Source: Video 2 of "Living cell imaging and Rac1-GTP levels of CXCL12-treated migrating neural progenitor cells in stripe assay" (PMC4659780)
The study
The authors isolate neural progenitor cells (NPCs) from embryonic day 13.5 mouse forebrain, grow them as neurospheres, dissociate them into single cells and seed them on dishes printed with protein stripes. They use this stripe assay to study how the chemokine CXCL12 affects NPC migration and polarization.

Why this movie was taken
It is the live recording of an NPC near a CXCL12 stripe; a similar movie uses control BSA stripes. The file is linked to the CXCL12 caption, but no label in the frames names the stripe protein, so this is not fully certain. Red/orange is LifeAct-RFP (filamentous actin), blue is Hoechst 33342 (nuclear DNA), and green is the printed stripe (FITC-BSA is the green label named for the control stripes). Single panel. Images were taken every 3 min for 1 h 27 min; the file holds more frames than this implies, so some may be repeated or blended. Scale bar 20 µm.

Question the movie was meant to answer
Do the shape and actin organization of an NPC near a stripe change over time, and if so, with any orientation relative to the stripe?

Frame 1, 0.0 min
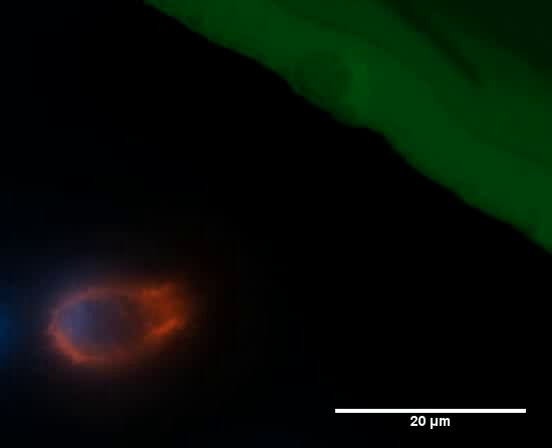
The subject is a neural progenitor cell from embryonic mouse forebrain, dissociated and plated beside a printed protein stripe, probably carrying CXCL12, though no label confirms it. A progenitor of this kind moves by polymerising actin at its front while cortical actomyosin holds and contracts the cell body around the nucleus. In other work, CXCL12 binding to CXCR4 activates Gi signalling and can raise Rac1-GTP, which drives branched actin assembly and protrusion. A cell off the stripe could sense the protein only if some of it is released and diffuses, or if a protrusion touches it; the experiment asks whether shape and actin then reorganise with respect to the stripe.

At the start the cell is compact but already asymmetric, about 15 µm long and 9 µm wide. LifeAct marks a continuous actin cortex around a Hoechst-stained nucleus, which sits toward one end. F-actin is enriched at the opposite end in a blunt cap with small corners, probably an early protrusive front. That end faces the stripe only obliquely, with a gap of over 20 µm and no process crossing it. This polarity may therefore predate any response to the stripe. Hoechst signal at the field's edge suggests a neighbouring cell, which could also influence orientation.

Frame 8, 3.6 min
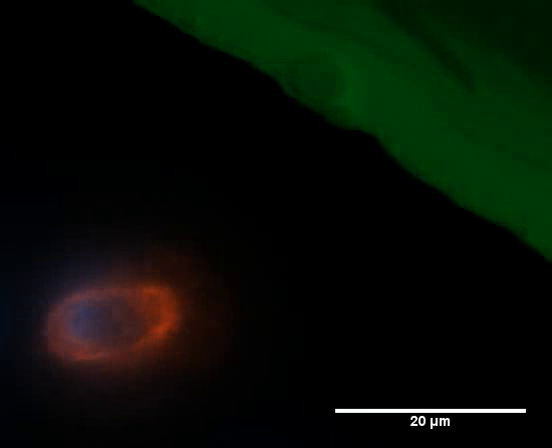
The progenitor is remodelling its actin-rich pole, probably trading a small cornered protrusion for a broader front. The corners have gone, leaving F-actin as a smooth, thick arc, and LifeAct along the opposite cortex is weaker and more diffuse. A faint LifeAct fringe now spreads about 5 µm beyond the arc, mainly on the side toward the stripe. This could be a thin lamellipodium, built by branched actin assembly under Rac1 and Arp2/3, with the arc as the denser actin behind it. Out-of-focus ruffles or a weakly labelled bleb would look similar.

The stripe has shifted by about 0.9 µm in the field while the cell has kept its place, so relative to the stripe the whole outline, rear included, has advanced by roughly 0.8 µm along its own axis. That is a small step, and a focus change could account for part of it. The same field shift may explain the loss of the neighbour's Hoechst signal. Because the change appears in one step between acquisitions, its true speed is unresolved. The fringe grows from the existing actin-rich pole and remains far from the stripe, so it may reflect that prior polarity rather than chemokine guidance.

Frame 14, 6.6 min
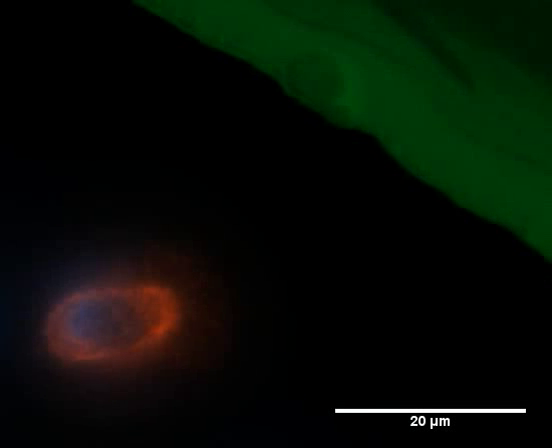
The progenitor shows no resolvable change over these three minutes: the F-actin arc still caps the same pole, the nucleus still sits toward the opposite end, and neither body nor stripe has moved. The cell has therefore not visibly advanced or turned toward the stripe.

This sameness is weak evidence for a stable cytoskeleton. Cortical actin in other cells typically turns over within seconds to a few minutes, so an arc that really persisted would need continual assembly balanced by disassembly. However, even the fine LifeAct texture is nearly identical throughout, so these frames may largely repeat one acquisition.

The faint LifeAct fringe beyond the arc also neither extends nor retracts clearly, and it fades outward without a sharp edge. That makes my earlier lamellipodium reading less secure: out-of-focus signal from a rounded, weakly spread cell is at least as likely. No process has approached the stripe, so guidance remains unsupported.

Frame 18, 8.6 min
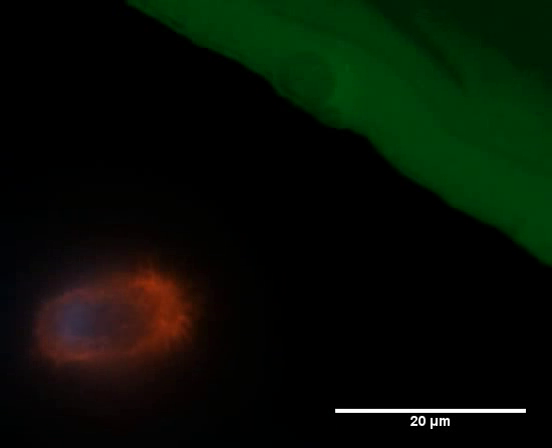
The progenitor is now probably extending its actin-rich pole. Measured against the stripe, which has itself shifted about 1 µm with the field, the front edge has advanced roughly 2–3 µm, while the nucleus and opposite end have stayed in place. The cell is thus elongating rather than migrating. The smooth F-actin arc has become a broader band bearing LifeAct spikes about 1–2 µm long, probably filopodia or microspikes: parallel bundles typically elongated by formins or Ena/VASP.

The spikes occupy part of the former fringe, so that fringe may have included a thin protrusion, contrary to my preference for blur alone. Retraction fibres left by a withdrawing fringe would look similar, and a lower focal plane could expose spikes already present.

One tuft points roughly toward the stripe, but others fan around the same pole, and none reaches it. Protrusion is therefore building on existing polarity, with guidance still unproven. The change is a single acquisition step; the spikes then look unchanged.

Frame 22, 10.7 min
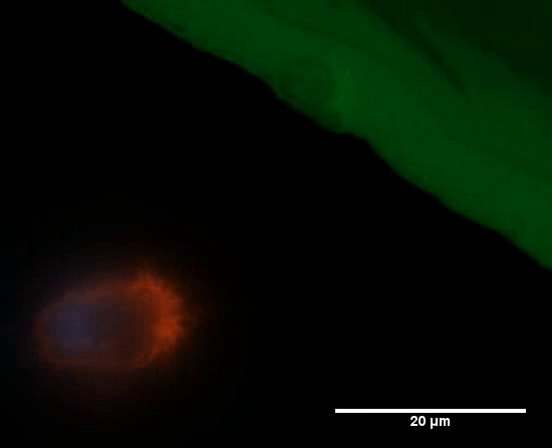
The progenitor has probably pulled its front back slightly while concentrating F-actin there. The actin-rich edge has withdrawn by roughly 1 µm while the opposite end has hardly moved, so the elongation I described was at least partly reversed, not the start of sustained advance. The broad LifeAct band has condensed into a narrower crescent with stubbier spikes, while LifeAct along the rear and flanks has dimmed. Uniform bleaching would not brighten parts of the front as it dims the rear, so actin may be redistributing toward that pole. A plausible cause is actomyosin contraction or retrograde flow outpacing polymerisation at the edge, as weakly adherent protrusions often do. The Hoechst signal is also softer, so a small focus change could explain part of this.

The tuft facing roughly toward the stripe persists through this single-step change, but it does not lengthen clearly. The cell remains polarised along its original axis, not reoriented to the stripe.

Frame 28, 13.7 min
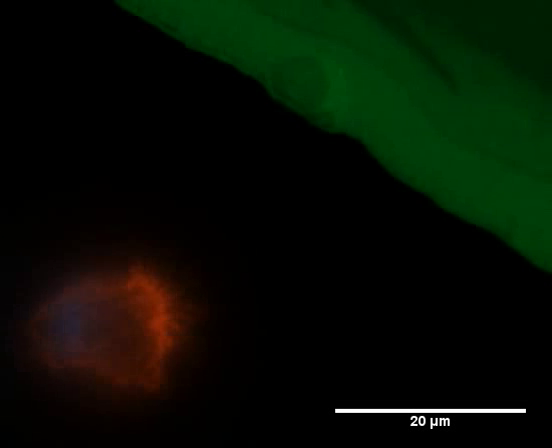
The progenitor is widening its front rather than advancing it, changing from an oval to a wedge, probably by spreading a thin lamella sideways. The actin-rich edge has grown from roughly 10 to 13 µm across, mostly through a new corner of about 2 µm on the flank facing away from the stripe. Dim LifeAct fills the area behind that corner, as expected of a thin actin sheet built by Rac1/Arp2/3-driven branching, with short spikes along its brighter rim. Allowing for the field's shift of nearly 1 µm, the leading edge, rear and nucleus have all held their positions, so the withdrawal I described has not continued.

A lower focal plane could exaggerate the change by exposing the adherent base, since the Hoechst signal is dimmer. The stripe-side tuft has thickened without clearly lengthening, so the front is being rebuilt on both sides. Spreading mainly away from the stripe argues against simple attraction at this stage. The shape changes in one acquisition step.

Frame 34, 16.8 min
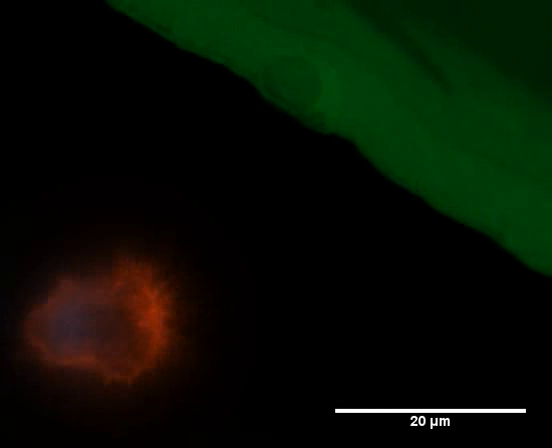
The progenitor has probably withdrawn its new lamella while rebuilding a continuous actin cortex, so the sideways spreading was short-lived. The corner on the flank facing away from the stripe has rounded off and receded by about 2 µm, leaving a curved rim with stubby spikes. LifeAct has strengthened around the rear and along that flank, where the outline dips inward. Actomyosin contraction could explain both changes, although a higher focal plane would also reveal more cortex and less basal sheet.

Meanwhile, the stripe-side tuft has broadened into a fringed patch and extended by roughly 1 µm, which weakens my point that spreading away from the stripe argued against attraction. The protrusive balance has shifted modestly toward the stripe, but one step cannot separate guidance from random fluctuation. Allowing for the field's roughly 0.8 µm shift, the front and rear have barely moved, but the Hoechst peak lies about 0.8 µm farther forward. The nucleus has therefore probably begun to move toward the actin-rich pole inside a nearly stationary outline, perhaps pushed by contraction behind it. The signal is dim, so one step of this size is only suggestive.

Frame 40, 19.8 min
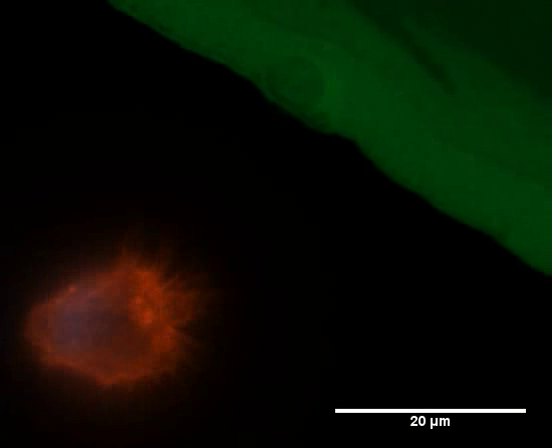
The progenitor is pushing out its actin-rich pole again, now mostly as a fan of spikes. LifeAct-rich protrusions there reach roughly 3–4 µm beyond the previous rim, while the rear has held its place relative to the stripe, so the cell is elongating without its body following. The narrow, straight spikes are probably filopodia, with the dim LifeAct between them perhaps a thin branched-actin veil.

Behind the fan, the continuous rim has broken into bright actin clumps, possibly ruffles or bundle roots folding back by retrograde flow. The opposite-flank spikes are gone, and the dips along both sides have filled out, giving a smoother teardrop. This weakens my suggestion of sustained contraction there.

The fan includes the stripe's direction but spreads widely around the existing pole, and its nearest tips remain about 18 µm short. Guidance is possible but unproven. LifeAct brightens by over a third at the rear as well as in the halo around the cell in this same step, so a change of focus or exposure, not only actin assembly, helps reveal the faint spikes and may exaggerate their extension.

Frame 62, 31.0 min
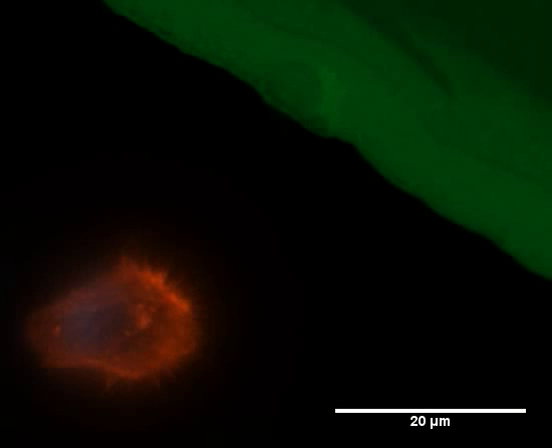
The progenitor is consolidating its fan of spikes into a broader lamella with a continuous actin rim. The long spikes shorten first, as LifeAct fills the space between them and the rim settles about 2 µm beyond its old position, probably because branched actin fills in between bundles. Meanwhile the cell body narrows behind the nucleus while the rear tip stays nearly put, giving a pear shape consistent with cortical contraction or a still-anchored rear.

The nucleus is now following the front: the Hoechst peak advances about 1.2 µm relative to the stripe during this interval, away from the rear and toward the bright actin clumps. The signal is dim, but the shift builds over several acquisitions, as forward pulling on the nucleus or squeezing from the narrowing rear would produce. The clumps barely move and now lie about 5 µm behind the rim. This counts against my idea that retrograde flow was carrying them inward; they may be dorsal ruffles or LifeAct-rich vesicles.

A tuft on the flank nearest the stripe lengthens briefly, then shrinks. LifeAct next concentrates along the stripe-facing rim and stays there, the clearest alignment so far. With a gap still near 20 µm and the nucleus moving along the cell's existing axis, however, it could be chance fluctuation of the existing front.

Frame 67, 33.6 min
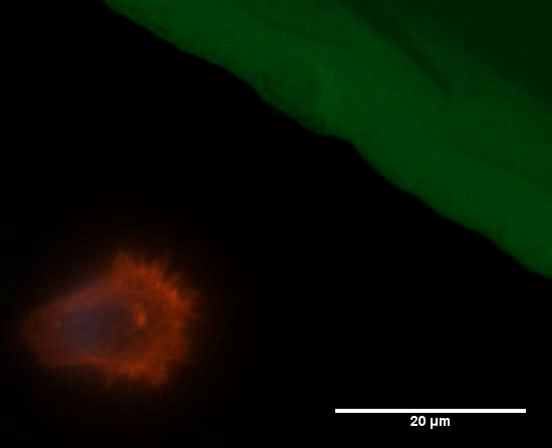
The progenitor is breaking its smooth lamellar rim back into spikes, so the consolidation I described did not last. The continuous LifeAct band facing the stripe has dimmed and split into projections about 1–2 µm long, probably filopodia exposed as the thin actin sheet between them withdraws. The foremost edge, just beyond the stripe-facing side, recedes by about 1 µm, while a new corner pushes out by 1–2 µm on the flank facing away from the stripe. Protrusion is thus being redistributed around the same pole: the spikes are most prominent toward the stripe, but the new corner weakens the alignment I called clearest.

The rear and nucleus hold their positions once the field's slight shift is allowed for, giving a wedge without net migration. The bright clumps have condensed into one elongated spot without moving clearly rearward, again giving no sign of retrograde flow. A focus change could contribute, since everything changes in one acquisition step and then stays the same.

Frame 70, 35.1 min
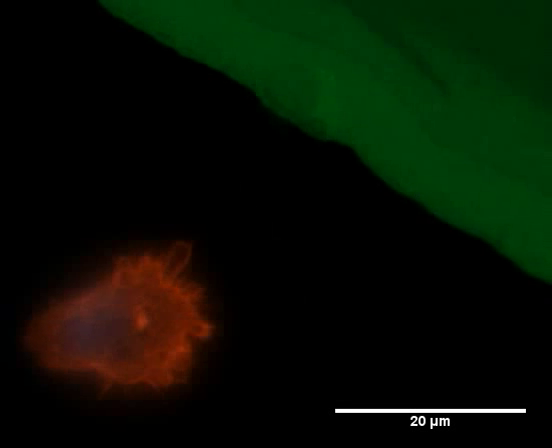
The progenitor has pushed a narrow process almost directly toward the stripe, the best-aligned protrusion so far. It extends about 4 µm from the stripe-facing rim and brings the nearest tip to roughly 16–17 µm from the stripe, about 3 µm closer than before. LifeAct outlines it as a loop around a dimmer interior. It could be two filopodial bundles joined at their tips, a thin sheet with a thickened edge, or a pressure-driven bleb that has regained an actin cortex; its straight sides make a simple round bleb less likely.

A smaller loop, about 2 µm, projects from the front, and the flank beyond it toward the side away from the stripe has filled out. Protrusion therefore continues around the whole pole, so one well-aimed process is suggestive but not proof of guidance. Relative to the stripe, the Hoechst peak has moved another 0.7 µm or so forward along the cell's own axis, toward an actin spot that has hardly moved, while the rear has followed by no more than about half a micrometre. The nucleus is thus probably advancing with the protruding pole, but not along the new process. Sharper LifeAct edges and a darker surround suggest a focus change that may help reveal the loops.

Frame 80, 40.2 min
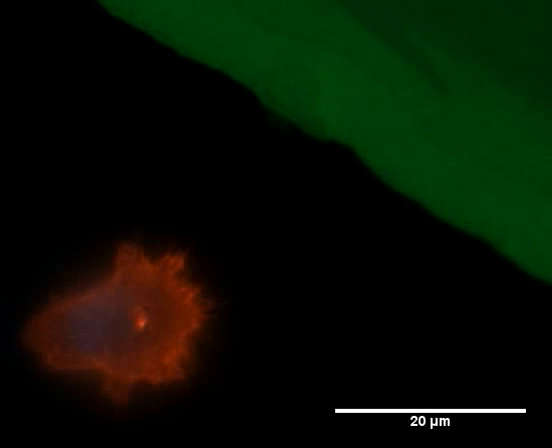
The progenitor has failed to sustain its best-aimed process and is now spreading sideways on both flanks. The loop toward the stripe has collapsed into a stubby cluster of LifeAct-rich spikes about 1 µm shorter, leaving the nearest tip roughly 17–18 µm from the stripe. It probably folded or was pulled back because it lacked firm adhesion. Persistence of bright, oblique bundles there fits paired filopodia or a folded sheet better than a simple bleb.

Two blunt lobes, each projecting about 1–2 µm, have grown just ahead of the nucleus: one roughly toward the stripe, the other almost directly away. The latter lies near an earlier spike, so a branched-actin veil may have filled in around it. The front loop has given way to fine spikes. This near-symmetric spreading weakens the case for guidance.

The rear and nucleus have not moved, nor has the actin spot, which is brighter and more compact, through actin accumulation or focus. Everything changed in one acquisition step.

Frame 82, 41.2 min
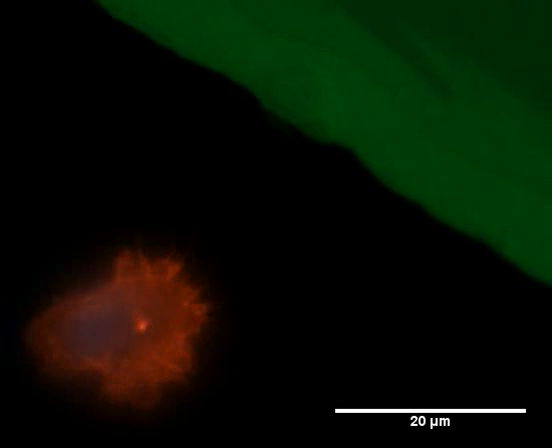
The progenitor is spreading mainly on the flank facing away from the stripe, where its narrow lobe has broadened from roughly 2–3 to 6 µm while barely advancing outward. Dim, even LifeAct now fills the recess between that lobe and the front corner, probably because a branched-actin sheet has grown sideways from the existing lobe, which supports the veil-filling I suggested. An oblique LifeAct bundle behind the corner may brace this sheet.

On the stripe-facing flank, the shallow gap between lobe and spike cluster has partly filled, but the cluster's bright tip has pulled back slightly beyond the field's small shift, so nothing has gained on the stripe. At the front, the fine spikes have gathered into one short tuft, with the rim beside it receding by less than 1 µm. The rear and nucleus stay put.

The flanks are no longer spreading symmetrically, and the bias away from the stripe further weakens attraction. Dimmer, softer rear LifeAct suggests a focus change may exaggerate the basal sheet.

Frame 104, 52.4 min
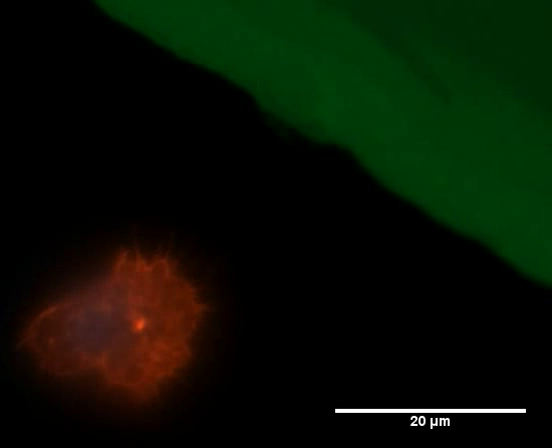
The progenitor is tidying its spread edge into a thinner, more polarised outline, still without moving its body. By about 45 min the oblique bundles facing the stripe round into small loops, probably because their tips lost adhesion and a sheet or curved bundle now links them. The lobe facing away dims and draws in, deepening the notch beside the nucleus, so that spreading bias did not persist. From about 47 min the rear sharpens to a point, with LifeAct lining its stripe-facing edge. The point lies roughly 0.5–1 µm farther back, so it may be a small protrusion or an anchored tip, not a retracting tail.

By the end the tuft at the front has largely flattened, while faint hair-like filopodia about 2 µm long rise from the loops, one tip roughly 16–17 µm from the stripe. Some hairs were faintly present before, and sharper focus may reveal both them and the rear edge. They point obliquely toward the stripe, but the nucleus and actin spot hold position, so guidance remains unproven.

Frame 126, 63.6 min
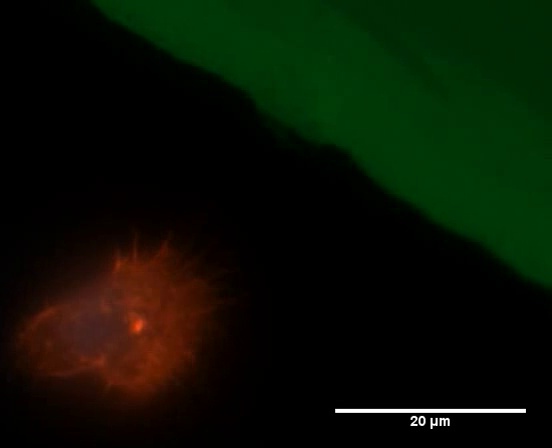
The progenitor is extending filopodia around much of its leading pole, strengthening a spiky front without moving its body. On the stripe-facing flank, the small loops sharpen into separate bundles from about 58 min, and by the end one merges into a broader, tapering corner. Fine LifeAct hairs then spread along the front from about 60 min, reaching roughly 3 µm beyond the old rim by 63.6 min. Tip polymerisation by formins or Ena/VASP could drive this, although a thinning sheet leaving retraction fibres would look similar. The front rim blurs, as does the stripe's own edge, so a drifting focal plane may exaggerate the hairs.

The new hairs fan from the stripe-facing side to straight ahead, a bias toward that half of the front. The nearest resolvable tips are now roughly 14 µm from the stripe, a gain of 1–2 µm, and no contact is visible.

The rear point blunts, while LifeAct outlines the concave flank behind the away-facing lobe, perhaps cortical tension. The nucleus and bright actin spot stay put: the cell is probing, not translocating.

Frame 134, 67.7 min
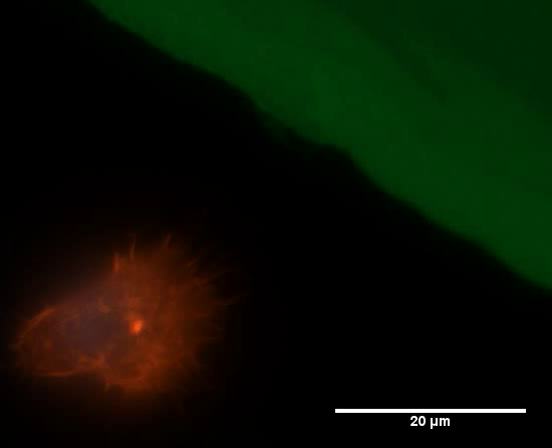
The progenitor is reworking its filopodia again without body movement. The tapering corner on the stripe-facing flank has lost its broad base by about 67 min, leaving a slender LifeAct bundle whose tip has hardly moved. A thin actin sheet has probably withdrawn or thinned around a still-anchored filopodium, so the bundle merging I described did not last. The neighbouring hair persists, bending slightly, which favours individually anchored bundles. Some front hairs now reach about 1 µm farther. A very faint hair between the slender bundle and the front becomes just traceable, with its tip roughly 12 µm from the stripe; it may have been extended by tip assembly, or it may simply have been too faint to follow before. The brighter tips remain 14–16 µm away.

LifeAct sharpens along both sides of the rear and forms a thin curved rim at the away-facing lobe. The cell may be reinforcing its cortex there, although a focus change could also reveal these edges. The rear extends by at most 0.5 µm rather than following the front, while nucleus and actin spot stay put. Continued probing on the stripe-facing half remains compatible with guidance, but it has still not become migration.

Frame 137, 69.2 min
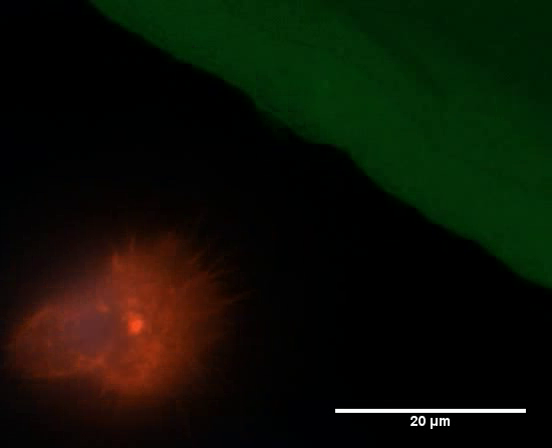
The progenitor keeps up its filopodial probing with little real change. LifeAct brightens by roughly a third over the cell body, the Hoechst signal and the haze around the cell rise too, and the stripe dims while its edge sharpens, all in one step. Actin assembly would not do that to every label at once, so the focus, and probably the exposure or display, has changed, and brightness cannot be compared across it.

Several fine LifeAct hairs between the stripe-facing side and straight ahead now stand out as separate, nearly parallel bundles, perhaps reaching a fraction of a micrometre farther, while the slender bundle and its neighbours on the stripe-facing flank look shorter against the stronger haze. Tip assembly at one set of filopodia and disassembly at another is possible, but the imaging change is enough to explain both.

The sharp cortical edges of the rear and the away-facing lobe have softened too. This weakens my suggestion that the cell was reinforcing its cortex there. The actin spot looks rounder and larger but stays just ahead of the nucleus, and its contrast with the surrounding LifeAct is lower, so growth is not shown. The rear has spread by no more than about 0.5 µm, so the body is not following the hairs, the nearest of which ends roughly 12 µm from the stripe.

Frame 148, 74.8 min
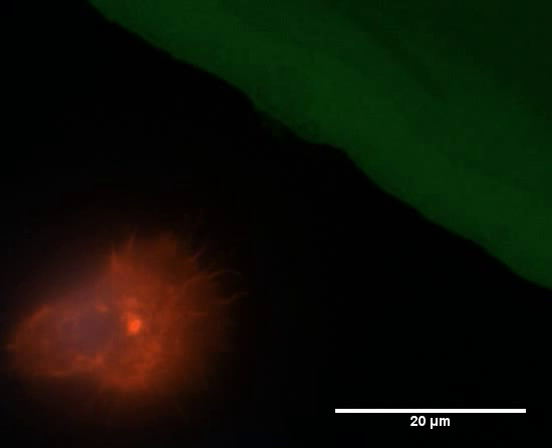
The progenitor is reshaping its existing filopodia rather than extending new ground. The nearly parallel hairs between the stripe-facing side and straight ahead have become fewer, more distinct LifeAct bundles, and by about 74 min two of them curve while their tips have barely moved. A bundle whose tip is anchored would bow like this if contraction or retrograde flow pushed on its root, though hairs that had lost adhesion could also simply drift sideways.

At least one bundle can now be traced several micrometres back into the cell body. The diffuse LifeAct around the front is dimmer, so the sheet between bundles has probably thinned, although a lower focal plane could equally expose the roots. The spikes on the stripe-facing flank have sharpened again without clear growth, supporting focus as the main cause of their earlier dimming.

The faintest hair still ends about 12 µm from the stripe, and the nucleus, actin spot and rear hold position: probing continues without traction that moves the cell.

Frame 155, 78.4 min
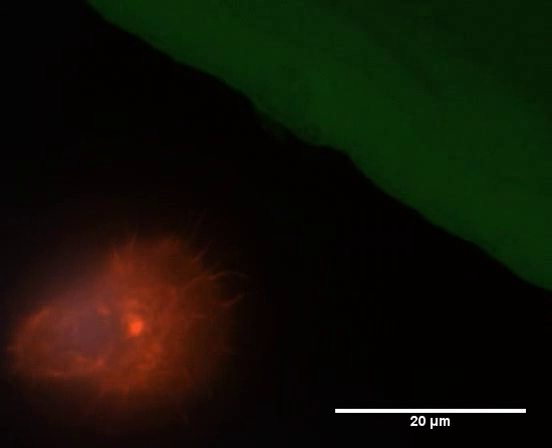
The progenitor is holding its spiky front nearly constant, adjusting filopodia without advancing. Little changes until about 77 min. By 78.4 min, the two curved LifeAct bundles between the stripe-facing side and straight ahead have changed their bend slightly, and the one nearer the stripe may reach about 0.5 µm farther. Such small bends suit flexible bundles pushed at their roots by retrograde flow or swaying freely, so this neither confirms nor excludes my anchored-tip idea.

LifeAct is somewhat dimmer and more textured in the away-facing lobe, while the actin spot looks broader. Thinning of that lobe is possible, but slight defocus or bleaching could contribute.

The very faint hair beyond the stripe-facing spikes still ends roughly 12 µm from the stripe, without clear growth or contact. At the opposite end, a fine LifeAct spike about 1 µm long can be made out at the rear tip, where a short retraction fibre or a filopodium would keep the cell attached. The nucleus, actin spot and rear shift only with the field, so polarity persists without traction that moves the cell.

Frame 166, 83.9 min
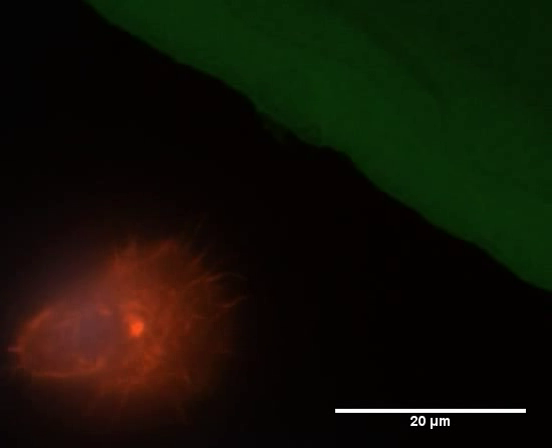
The progenitor's rear becomes better defined but does not measurably retract. At about 81.4 min the LifeAct cortex around the rear sharpens into a thin, rounded rim, with the fine spike, about 1 µm long, standing out behind it. Relative to the stripe, the edge of the rim and the spike's tip have both stayed within about 0.3 µm of where they were, so what has gone is mainly the diffuse signal that filled the space around them. A lower focal plane explains this most simply. The spike could still be a retraction fibre anchoring the rear while cortical actomyosin holds the rim taut, which would fit a rear that has lagged the front; a stable filopodium would look the same.

The diffuse LifeAct also dims over the away-facing lobe, leaving faint hairs there, while the front bundles become easier to trace inward. Sheet thinning is possible, but such a cell-wide change makes a focus contribution likely.

The front filopodia shift little and their tips gain no ground on the stripe. The nucleus and actin spot stay put, so the cell is holding its position.

